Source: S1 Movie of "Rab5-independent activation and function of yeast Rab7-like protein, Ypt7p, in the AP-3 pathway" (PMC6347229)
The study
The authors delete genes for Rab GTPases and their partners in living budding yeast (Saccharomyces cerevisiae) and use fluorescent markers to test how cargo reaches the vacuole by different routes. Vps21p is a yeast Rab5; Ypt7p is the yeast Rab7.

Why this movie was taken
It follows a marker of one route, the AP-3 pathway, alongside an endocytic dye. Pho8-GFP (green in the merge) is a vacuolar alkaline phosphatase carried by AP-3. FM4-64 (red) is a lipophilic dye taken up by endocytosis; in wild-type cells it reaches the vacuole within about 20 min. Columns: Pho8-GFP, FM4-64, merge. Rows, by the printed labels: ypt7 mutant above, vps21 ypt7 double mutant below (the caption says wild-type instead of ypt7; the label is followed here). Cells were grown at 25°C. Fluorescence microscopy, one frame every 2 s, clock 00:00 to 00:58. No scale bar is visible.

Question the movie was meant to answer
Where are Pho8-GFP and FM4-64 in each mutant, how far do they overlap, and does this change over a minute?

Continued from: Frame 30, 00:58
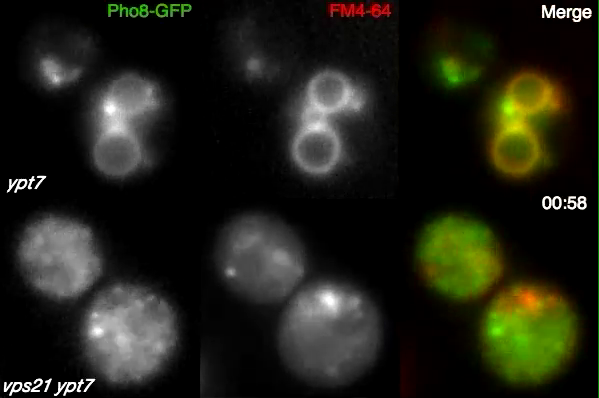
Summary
Yeast vacuoles receive Pho8 from the Golgi by the AP-3 route and FM4-64 from the plasma membrane through endosomes. Vps21p is known from other work to support endosome fusion, and Ypt7p to bind HOPS for fusion at the vacuole (PMC7560216). In the row labelled ypt7, both cargoes marked the rims of two large vacuoles from 00:00, with a small third one between them, clear in most frames from 00:14 to 00:50. In the dye image this group swung by about 10° from 00:24 to 00:30 and back by 00:44 without fusing. A dye-bearing body on the upper vacuole's far side changed from a thickened rim to a distinct projection by about 00:38 and stayed. Pho8 remained concentrated on the opposite side.

The vps21 ypt7 cells never showed a lasting vacuolar rim. Pho8 remained mottled throughout them, in small carriers or perhaps tiny fragmented vacuoles, which are known in this mutant (PMC9562215). Its pattern largely changed every 2 s, partly through focus, although one punctum in the smaller cell held from 00:42 to 00:50. The dye stayed in a few clusters at nearly fixed sites in both cells, while small endosomes moved or vanished. Probably both routes stall before normal delivery, in mostly different compartments.

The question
The movie answers partly. In the ypt7 row, the cargoes overlap extensively on vacuole rims (00:00, 00:44, 00:58) but differ in local enrichment beside them. In vps21 ypt7, Pho8 is dispersed while bright FM4-64 is clustered. Fine Pho8 and dye patterns show almost no correlation in either cell (about 0.0 and 0.1), no more than for frames taken at different times. Individual patches change, but these overall patterns do not.

Overlap within the diffuse signal cannot be resolved. The channels shift and change focus independently, and the vacuole swing appears only in the dye, so paired images probably do not show the same instant. Low correlation for fast-moving membranes may partly reflect this. With few cells and a disputed label, whose large vacuoles fit wild-type better, the movie cannot establish what losing Ypt7p alone does or what losing Vps21p adds.

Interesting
1. The larger double-mutant cell's main dye cluster stays fixed while Pho8 patches change. Over 2 s its fine dye pattern correlates at about 0.9 and its Pho8 pattern at about 0.3. Endosomes may be tethered together or simply form a large, slow aggregate. I am confident of its persistence but not its cause. Faster 3D tracking, actin or microtubule disruption, and electron microscopy could distinguish these.

2. In that cell, the strongest Pho8 spot lies in the same edge region in 17 of 30 frames, including 00:02 to 00:06, 00:30 to 00:34 and 00:52 to 00:58, although this region is only about 13% of the area. It carries little matching dye. Carriers may gather at a preferred site, such as a Golgi element, or this part may simply lie better in focus. Confidence in the recurrence is moderate, and in the cause low. Golgi, ER and AP-3 markers imaged simultaneously would test this.

3. Around the upper vacuole in the ypt7 row, one adjoining structure is richer in Pho8, while the body that comes to project from the far side is relatively richer in dye (00:30, 00:44, 00:58). AP-3 carriers and endosomes may dock at different sites, or the body may be a small vacuole turning into view. The recurrence is moderately certain; docking is a guess. HOPS and endosome markers in genotype-verified cells, imaged simultaneously in 3D with photobleaching for exchange, could test it.

